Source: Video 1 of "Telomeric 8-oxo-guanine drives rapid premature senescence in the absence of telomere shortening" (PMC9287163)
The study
The authors express a FAP-mCerulean-TRF1 fusion protein at telomeres of human cells. When it binds the dye MG2I and is lit with 660 nm red light, it makes singlet oxygen, producing the base lesion 8-oxo-guanine at telomeres. They then test how the cells respond.

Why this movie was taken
It is an example from live imaging of hTERT BJ fibroblasts (BJ FAP-TRF1) given 5 min dye + light. The legend says imaging was 24 h following treatment; whether it started then is not clear. Red is a histone H2B label for chromatin (H2B-mCherry in the methods, H2B-RFP in the text). Left panel: red over DIC (transmitted light); right panel: red alone. The objective was ×20. The printed clock runs from 331.95 to 621.97 min, about 5 min per distinct frame (the methods say 4 min); its zero is not defined. Scale bar 100 µm.

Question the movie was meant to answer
How does the chromatin of a treated cell behave over time, including through any division, and does any lie outside the main nuclei?

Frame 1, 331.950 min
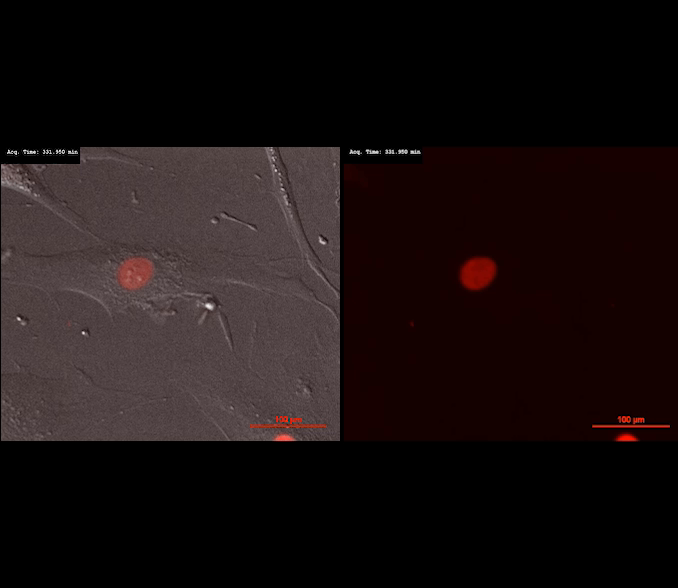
These are hTERT-immortalised human fibroblasts, flat, adherent cells that normally copy their DNA, condense it into chromosomes, and split it between two daughters. TRF1, part of the shelterin complex, binds the telomere repeats capping each chromosome end. Fusing FAP to it confines singlet oxygen, and so 8-oxo-guanine, largely to telomeres. The experiment asks whether that small lesion disturbs the whole chromosome set. H2B, a core histone, reports all chromatin, so it can reveal condensation, segregation, lagging chromatin or a micronucleus, but not the lesion or individual telomeres.

The central cell is in interphase: its H2B fills one smooth oval nucleus almost evenly, with no condensed chromosomes, and the small bodies inside it in DIC are probably nucleoli. The cell is still well spread, with long thin extensions and granular, organelle-rich cytoplasm around the nucleus, not rounded for mitosis. By the scale bar the nucleus is about 45 µm long, large for a fibroblast; it may be enlarged, but one frame cannot separate G2, arrest or a calibration error.

No separate H2B body lies beside this nucleus. A faint distant speck cannot be assigned to chromatin and may be debris. A second, brighter nucleus is cut off at the field's edge, so its state is unclear.

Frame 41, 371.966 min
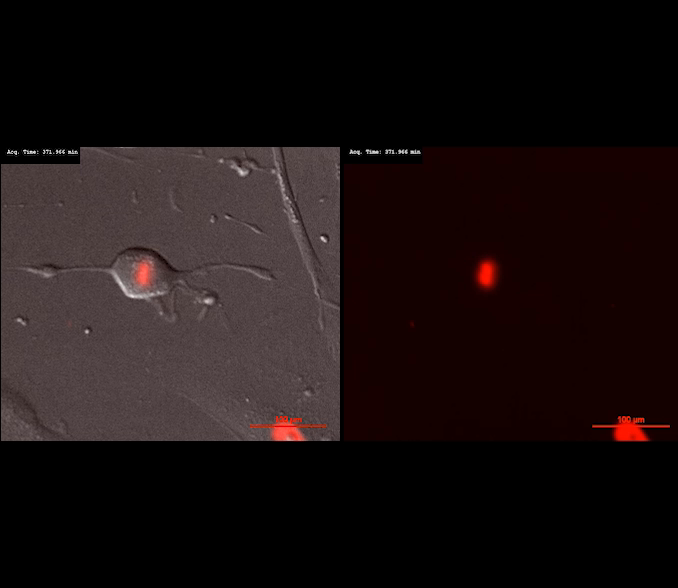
The cell has entered mitosis and gathered its chromosomes onto a metaphase plate. H2B still filled a large nucleus at 342 min. By 352 min it had contracted into a brighter ring with a dim centre, as expected when condensed chromosomes collect around a forming spindle, so the nuclear envelope had probably broken down. By 362 min the chromatin formed a bar, which persists at 372 min. Spindle microtubules, unlabelled here, presumably hold the chromosomes there while the checkpoint monitors kinetochore attachment.

The cell body rounds up as adhesions and cortical actomyosin are probably remodelled, leaving thin processes attached. The plate lies across their axis, so the spindle probably runs along it.

The earlier possibility of arrest is now excluded: the nucleus was in late G2 or prophase, and any damage signal did not block mitotic entry. No chromatin is visibly off the plate, though blur could hide one chromosome. The distant speck stayed put as the cell retracted, favouring debris.

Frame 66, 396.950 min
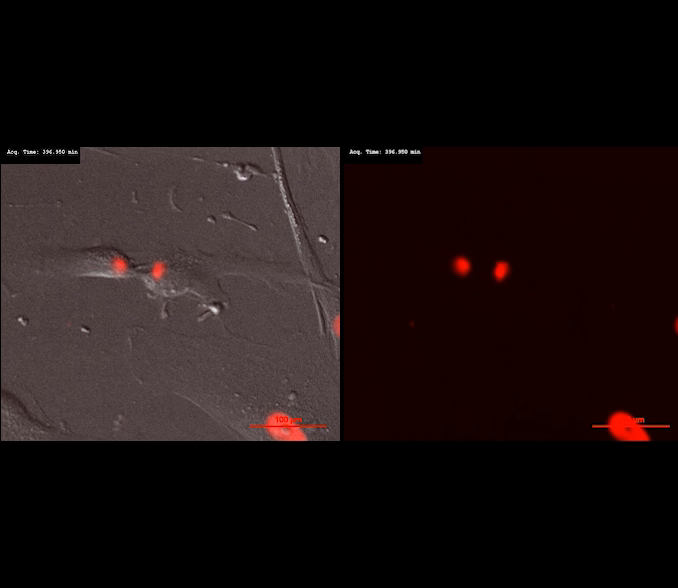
The cell has divided its chromosomes and nearly all of its cytoplasm between two daughters. The plate held until 377 min; by 382 min H2B formed two masses, so anaphase began within that gap. Separase had presumably cut cohesin once the spindle checkpoint was satisfied, roughly 30 min after the chromatin first condensed into a ring, with no sign of prolonged arrest. The sets moved apart along the axis of the processes, confirming the predicted spindle direction.

By 387 min a furrow, probably driven by an actomyosin ring, had pinched the cell between them. The daughters then flattened and spread back along the old processes. A thin bridge still seems to join them, so abscission is not shown. Both chromatin masses remain compact, as in telophase.

One set looked dimmer at first but later matched its sister, suggesting a tilted spindle rather than unequal DNA. No H2B bridge, laggard or micronucleus is visible, though thin strands or small fragments could escape this resolution. One mass has a slightly pointed edge, too ambiguous to call a defect.

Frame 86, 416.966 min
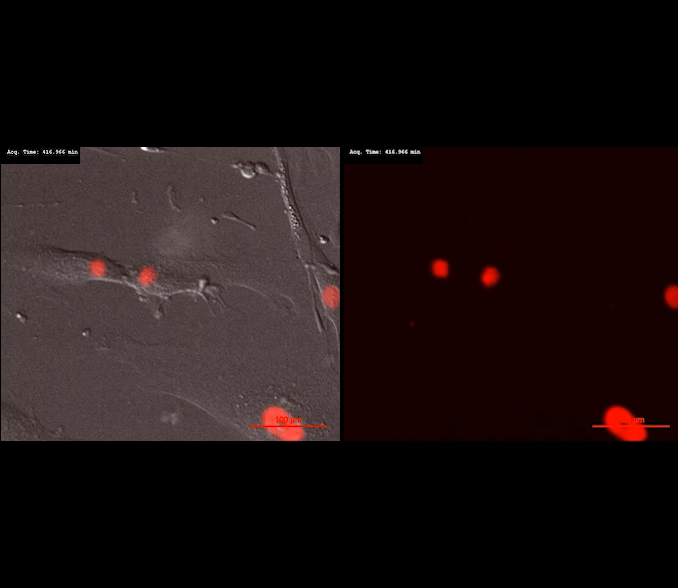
The daughters are moving from telophase towards early G1, respreading and drawing apart while their chromatin begins to reorganise into nuclei. The two H2B masses separate from roughly 50 to 65 µm. Since cytokinesis is already well advanced, this probably reflects daughter cell crawling and traction on the old processes more than spindle elongation. Both cells lie flatter and longer than before, as expected when adhesions and actin protrusions are rebuilt.

Their chromatin becomes rounder and a little broader but stays compact, so decondensation has only begun. Nuclear envelopes are probably re-forming, though nothing here labels them. The pointed edge noted earlier has smoothed out, which weakens the case for a trailing chromosome. No H2B strand or separate body appears between or beside the daughters, but small fragments could be hidden within or against these dense masses.

Their cytoplasm still touches or overlaps, so abscission remains unresolved. Two neighbouring nuclei shift further into view while the speck stays fixed, indicating migrating interphase cells.

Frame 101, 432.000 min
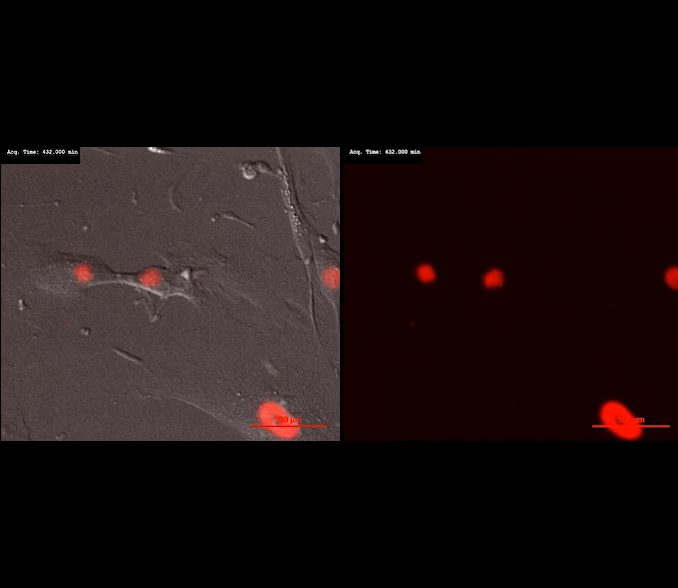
The daughters are pulling apart faster than their nuclei are re-forming, as expected for respreading fibroblasts in early G1. Their H2B masses move from about 65 to 87 µm apart, and nearly all of that comes from one daughter: the cell farther from the neighbours shifts its nucleus about 19 µm outward and spreads a broad, thin sheet ahead of it, while its sister's nucleus barely moves. That asymmetry supports crawling, probably driven by actin protrusion and new adhesions, over any residual spindle push.

The cytoplasm between them is drawn into a narrow, taut strand. It carries no visible H2B, so no chromatin bridge is detected, but whether abscission has happened remains unsettled.

Both chromatin masses broaden and dim slightly, consistent with decondensation and import into growing nuclei. The less mobile daughter's nucleus has a somewhat lobed outline; this could be uneven reassembly or blur, and no separate H2B body sits beside either nucleus. The fixed speck remains unrelated to their movement.

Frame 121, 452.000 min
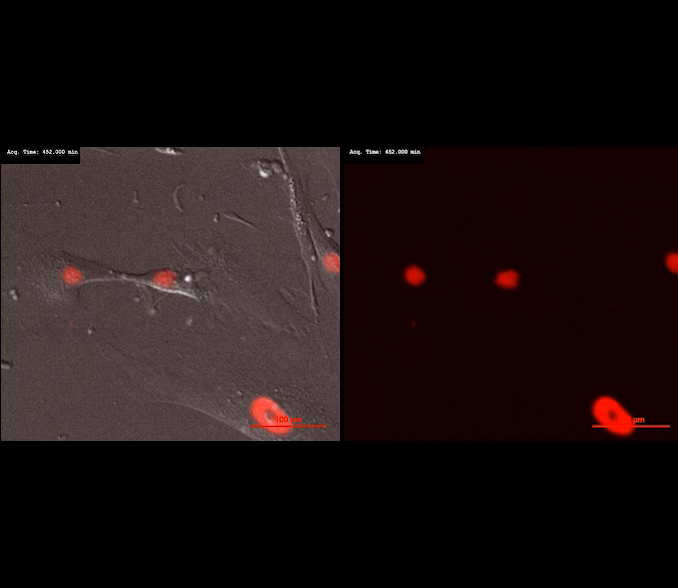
Both daughters now crawl outward, so the earlier one-sided movement has given way to mutual separation. Their nuclei barely part until about 437 min, then separate faster with each interval, reaching about 120 µm from 88 µm. Each contributes roughly 15 to 18 µm. Traction from newly spread edges probably drives this, with the nuclei carried along. The cytoplasmic strand lengthens without an obvious break; a small thickening on it could be a midbody, but is unlabelled. It carries no detectable H2B.

Nuclear rebuilding lags behind. Both H2B masses remain small, but the daughter nearer the neighbours keeps and strengthens its lobed outline, now broader with a shallow notch. Persistence makes blur a weaker explanation, leaving uneven envelope reassembly, pulling forces or a chromosome against the main mass. The refractile body beside it lacks H2B, so it is not an evident micronucleus.

A neighbour's interphase nucleus has an H2B-poor hole, perhaps a large nucleolus; scale-bar text may have hidden it earlier.

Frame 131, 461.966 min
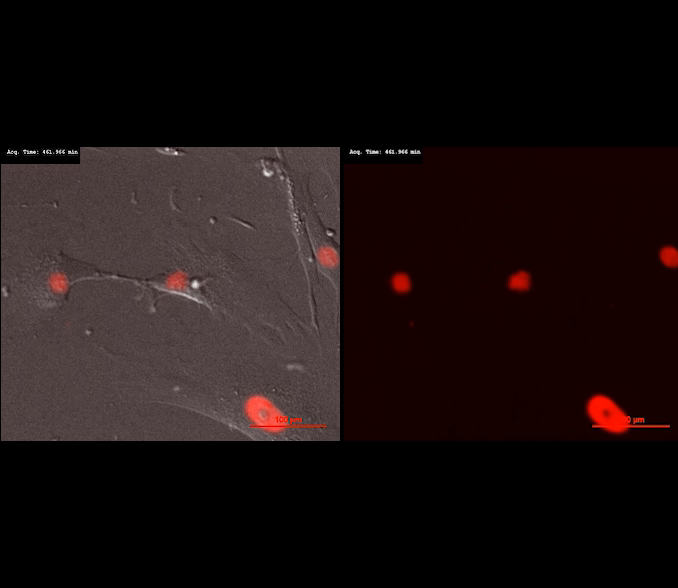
The daughters keep crawling apart, now at a steady pace: their nuclei move from about 120 to 138 to 154 µm apart, shared almost equally, so the earlier acceleration has levelled off. Each nucleus travels nearly 2 µm/min, fast for fibroblast migration, so post-mitotic respreading probably still drives it. The cytoplasm between them drains towards the cell bodies, leaving a thinner strand. Its small thickening stays midway as both cells leave, which fits a midbody, but no break shows abscission.

Nuclear growth remains slight about 80 min after anaphase. The outer daughter's nucleus is smooth and oval, while its sister's keeps the notch and lobes as it moves, favouring real irregular nuclear shape over blur; the cause is unresolved. No H2B lies on the strand or outside either nucleus. The refractile body travels with this daughter, so it is probably attached or internal, but still lacks H2B.

The neighbour's H2B-poor hole moves with its nucleus, supporting a nucleolus.

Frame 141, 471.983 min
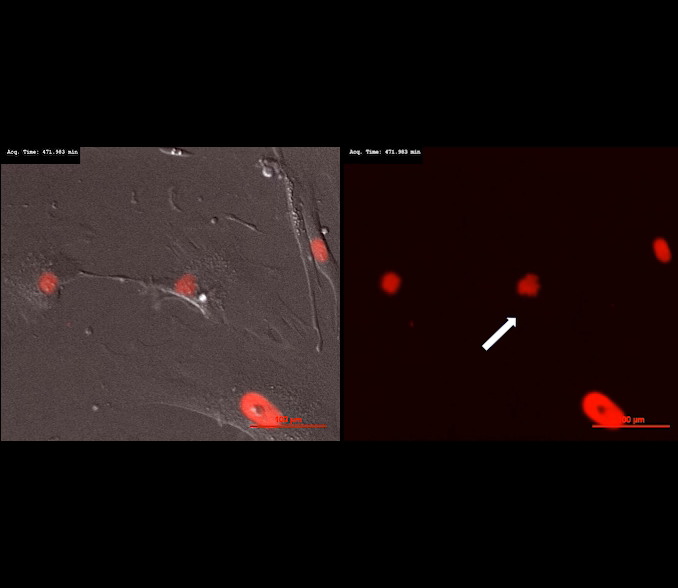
The daughter nearer the neighbours is rebuilding a visibly misshapen nucleus, even as both daughters go on crawling apart. In its H2B mass the notch deepens, setting off a bulge on one side, and smaller knobs appear along the opposite edge. Its sister stays smooth and nearly round under the same imaging, which makes blur an unlikely cause. Probably some chromosomes sat off the main mass as the envelope re-formed, or the envelope sealed unevenly; lamina weakness or cytoskeletal pulling could also contribute. The authors' arrow singles out this nucleus, but H2B cannot link its shape to telomere damage. Each bulge is still continuous with the nucleus, so no separate micronucleus is shown.

The nuclei part from about 154 to 169 to 179 µm, perhaps beginning to slow. The outer daughter's broad rear narrows to a taut tether that carries no H2B and shows no clear break. The refractile body, still without H2B, swings around its nucleus, arguing against its being inside.

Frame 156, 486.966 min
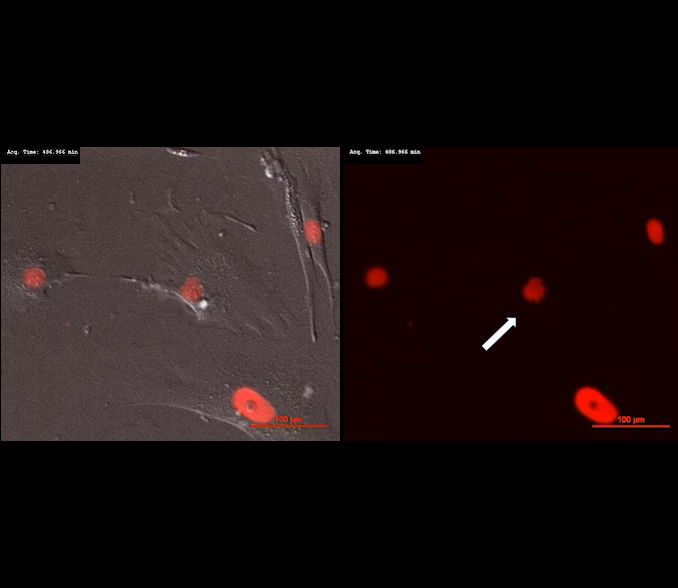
The irregular daughter is not smoothing its nucleus as it enters G1, so the defect is lasting, although its form is still changing. Over 15 min, the H2B outline keeps its upper lobe and side notch, while a small pointed projection appears on the lower edge by 477 min and persists. The sister nucleus stays smooth and round. Roughly 105 min after anaphase, a purely transient reassembly state becomes less likely; chromosomes enclosed off the main mass, or an envelope and lamina that yield to cytoskeletal force, remain possible causes. The lobes and projection all stay joined to the nucleus, so these are buds at most, not a separate micronucleus.

The daughters still separate, from about 180 to 205 µm, but more slowly than before. The outer cell now does most of the moving, while the misshapen one nearly stops and keeps a broad, fan-like sheet spread on the substrate. Their tether thins further, without H2B or a clear break.

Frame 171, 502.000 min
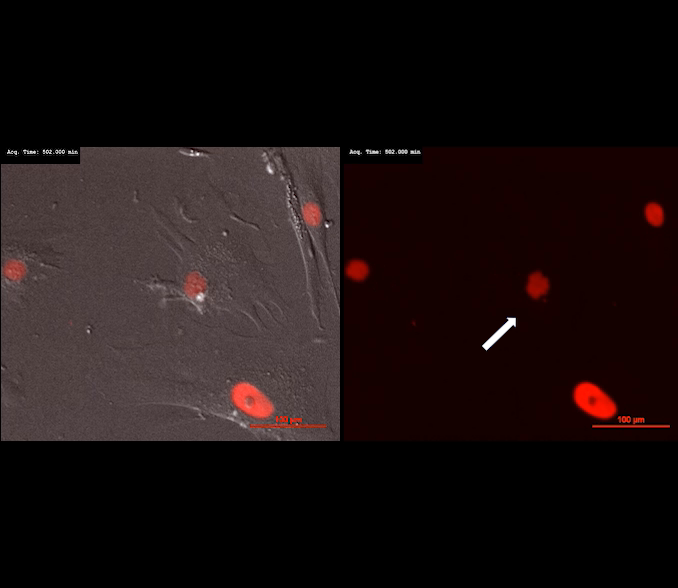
The daughters have probably become physically independent. A very thin strand still spans them at 492 min, but its middle is gone by 497 and only short stubs remain by 502, although a thread below DIC contrast could persist. ESCRT-driven abscission or rupture by traction would look alike; BJ fibroblasts first held in suspension can break this bridge by migrating apart, without ESCRT (PMC5823655). No H2B lies along its path. The nuclei part from about 205 to 235 µm, mostly through the outer daughter and faster after 492 min, so the tether may have been restraining it.

The irregular nucleus enlarges by roughly 15% in projected area, as expected in G1, and its notch becomes shallower, but its outline stays scalloped. The small projection on its edge lengthens: a faint H2B tip stands off the nucleus at 492 min, and by 502 it is a distinct speck across a dimmer gap. This is the first candidate micronucleus, and it seems to grow out of that projection, so a bud being drawn out fits too. In HeLa cells under replication stress, nuclear buds can form without a visible bridge and occasionally detach (PMC2851613). The speck lies close to the refractile body, so stray signal remains possible.

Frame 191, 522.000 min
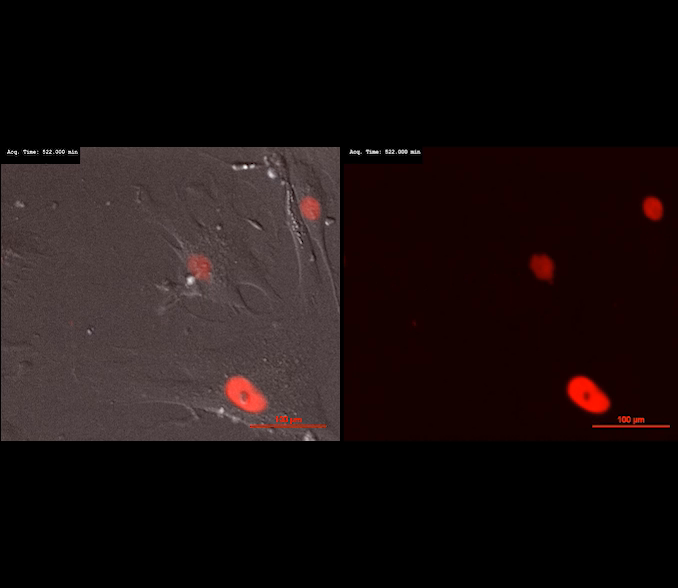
The irregular daughter probably carries a small extra piece of chromatin beside its nucleus. The H2B speck travels with the cell: a dimmer gap sets it off at 507 min, it lies against the edge by 512, barely shows at 517, and stands out again as a short tip at 522. Meanwhile the refractile body moves to the other side of the nucleus, about 25 µm from the speck, which largely removes my earlier worry about stray signal from it. The lobes of the nucleus appear to turn by roughly 40° between 507 and 522 min, yet the speck ends near where it began, on the trailing side. A body held in the cytoplasm would behave this way more readily than a bud fixed to one lobe, although reshaping of the nucleus could mimic turning. A micronucleus is therefore somewhat favoured, perhaps a missegregated chromosome, a fragment or a pinched-off bud; a stalked bud is not excluded, and neither its envelope nor a telomere origin is shown.

The main nucleus stays scalloped but grows slightly. It moves little at first, then shifts about 15 µm in the last 5 min while the old tether stub shortens, as expected of a migrating fibroblast retracting its rear. The smooth sister crawls out of view, further evidence that the daughters are independent.

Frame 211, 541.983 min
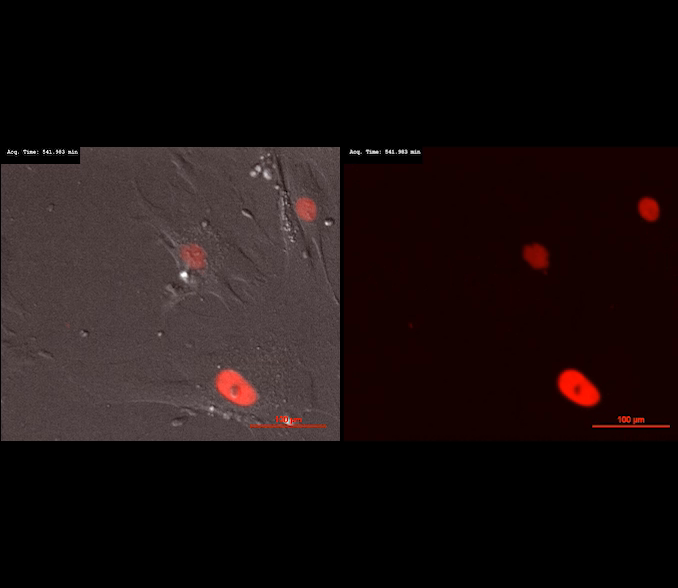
The irregular daughter keeps its extra chromatin body as it crawls on, but the gap between that body and the nucleus comes and goes. The H2B speck is a tip joined to the edge at 527 min and nearly so at 532, lies across a clearly dimmer gap only at 537, and is linked again by faint signal at 542. The nucleus advances roughly 17 µm, and the speck trails it throughout, staying within a few micrometres. This following fits a micronucleus carried in the perinuclear cytoplasm, probably held by cytoskeleton, but equally a bud on a thin chromatin neck that stretches and shortens. At this resolution blur can hide a small gap, and a thread can be too faint to detect. The refractile body stays on the nucleus's other flank, so it does not explain the speck.

The main nucleus broadens little and remains scalloped, with a sharper notch on its leading side. About 160 min after anaphase, the cell shows no visible repair of its nuclear shape or reabsorption of the small body. H2B still cannot reveal which chromosome it contains.

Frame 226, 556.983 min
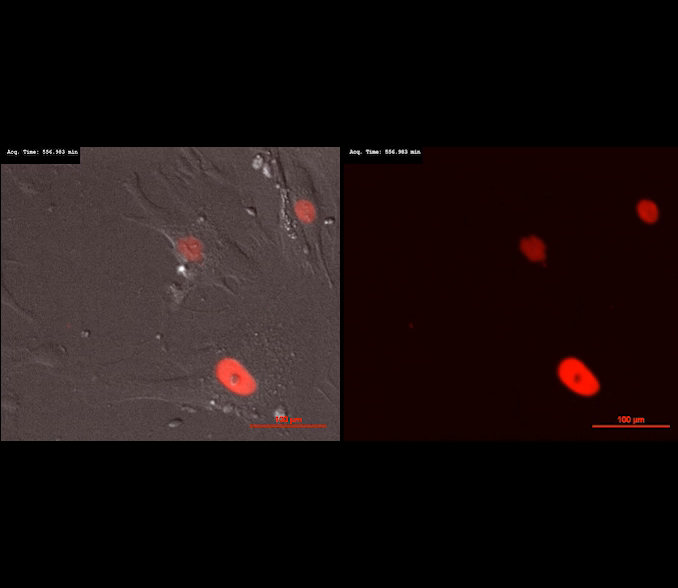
The irregular daughter still carries its small chromatin body and keeps its misshapen nucleus about 175 min after anaphase, so neither resolves in early G1. The cell slows: its nucleus advances roughly 11 µm, nearly all in the first 10 min, and the H2B speck follows at a nearly constant distance on its trailing side. Only a shallow dip in signal separates the two at 547 and 557 min, and almost none at 552. The speck looks slightly elongated toward the nucleus, with faint signal reaching the edge. A micronucleus held close by the cytoskeleton and a bud on a thin chromatin stalk both remain plausible, and blur at this resolution could close a small gap.

The main nucleus keeps its notch and scalloped outline without clear growth, suggesting a stable shape defect rather than delayed rounding. The neighbour's interphase nucleus travels about 14 µm yet stays smooth, so migration alone does not deform nuclei here.

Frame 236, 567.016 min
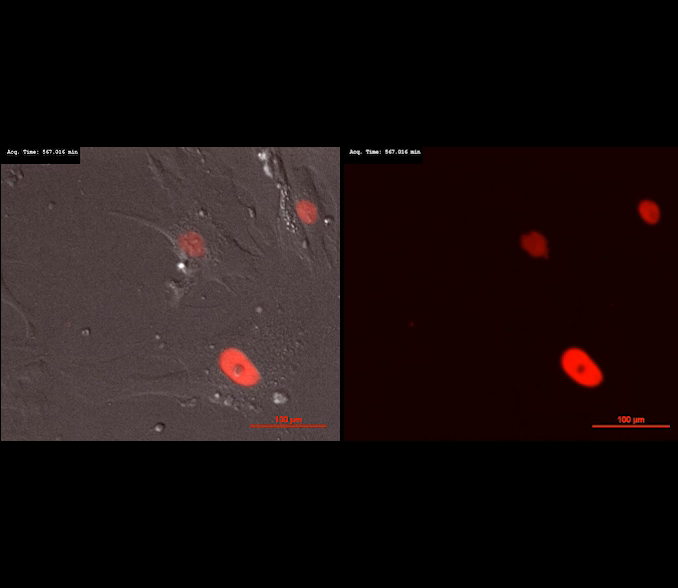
The irregular daughter has almost stopped, and its small chromatin body is now drawn up against the nucleus. Around 557 min the H2B speck hung off the trailing edge. By 562 min it lies closer, and at 567 min it forms a short point continuous with the outline, while the nucleus moves only about 4 µm. A micronucleus pressed against the envelope in projection, or a bud on a shortening stalk, would look the same here. The body has met the nuclear edge before and stood off again by 537 min, so this contact is not evidence of fusion or reabsorption.

The main nucleus keeps its notch and scalloped edge while enlarging slightly, by perhaps 5% in area, so it grows without rounding up. The cell meanwhile extends a long, curved, thin process on the side opposite the speck, probably actin-driven exploration before it moves again, although a nucleus pulled that way has not yet followed far. The large neighbour's nucleus travels about 11 µm and remains smooth.

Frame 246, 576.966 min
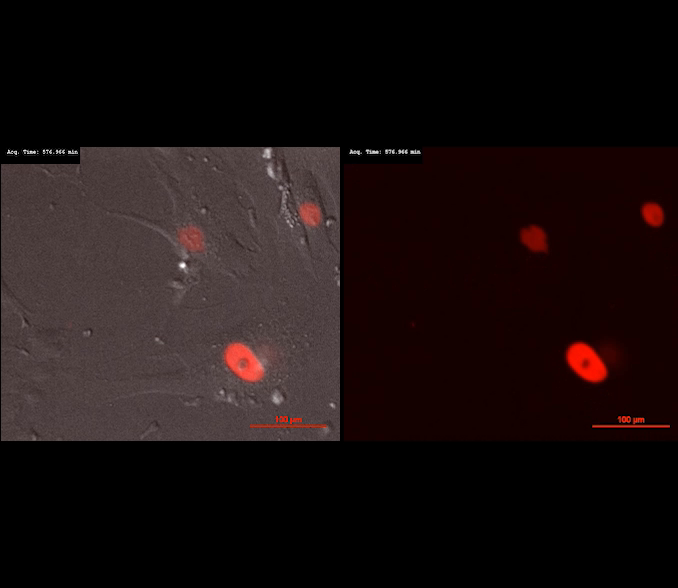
The irregular daughter keeps both its misshapen nucleus and its extra chromatin about 195 min after anaphase, with neither visibly repaired. The nucleus advances roughly 8 µm while its notch and scalloped edge persist, and the small H2B body stays on the trailing corner. It stands out as a narrow point at 572 min and is a short, blunter tip by 577 min. Its continued contact, with no clear gap since 562 min, makes a chromatin bud somewhat easier to accept, but a micronucleus pressed against the envelope would look the same. The curved process persists, yet the nucleus does not move along it, so it is not evidently steering the cell.

A diffuse H2B-channel haze appears beside the large neighbour's nucleus only at 577 min. That nucleus moves about 10 µm but stays smooth and sharply bounded, so chromatin leakage is unlikely; the haze is probably an out-of-focus floating cell or debris, not a micronucleus.

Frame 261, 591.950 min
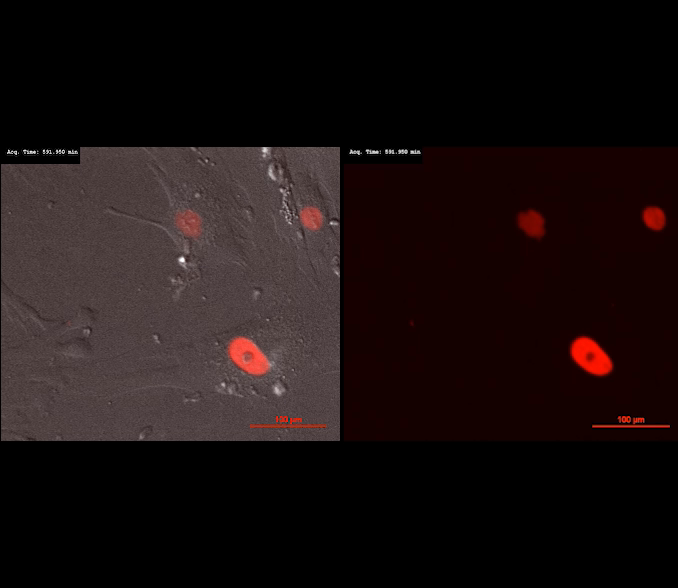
The irregular daughter resumes steady migration, with its extra chromatin drawn close against the nucleus. About 210 min after anaphase, the nucleus has moved roughly 18 µm at a fairly even pace. At 582 min the small H2B tip sharpens one trailing corner of the nucleus; at 587 it hardly projects; by 592 it is a blunt knob lying about 20° further round the trailing edge, while the corner itself stays in place and the nucleus has not turned. If this is the same body, it slides along the nuclear surface, which is easier for a micronucleus pressed against the envelope than for a bud fixed at one point. The shift is small, however, and a second bulge appearing beside the first is possible. No gap is visible. The notch and scalloped edge persist as the nucleus enlarges slightly.

The long process straightens and stays extended while the nucleus moves past its base, so it is probably a taut, still-adherent side arm rather than the leading edge.

The haze beside the neighbour is gone by 582 min and its nucleus stays smooth, supporting a passing out-of-focus object over chromatin leakage.

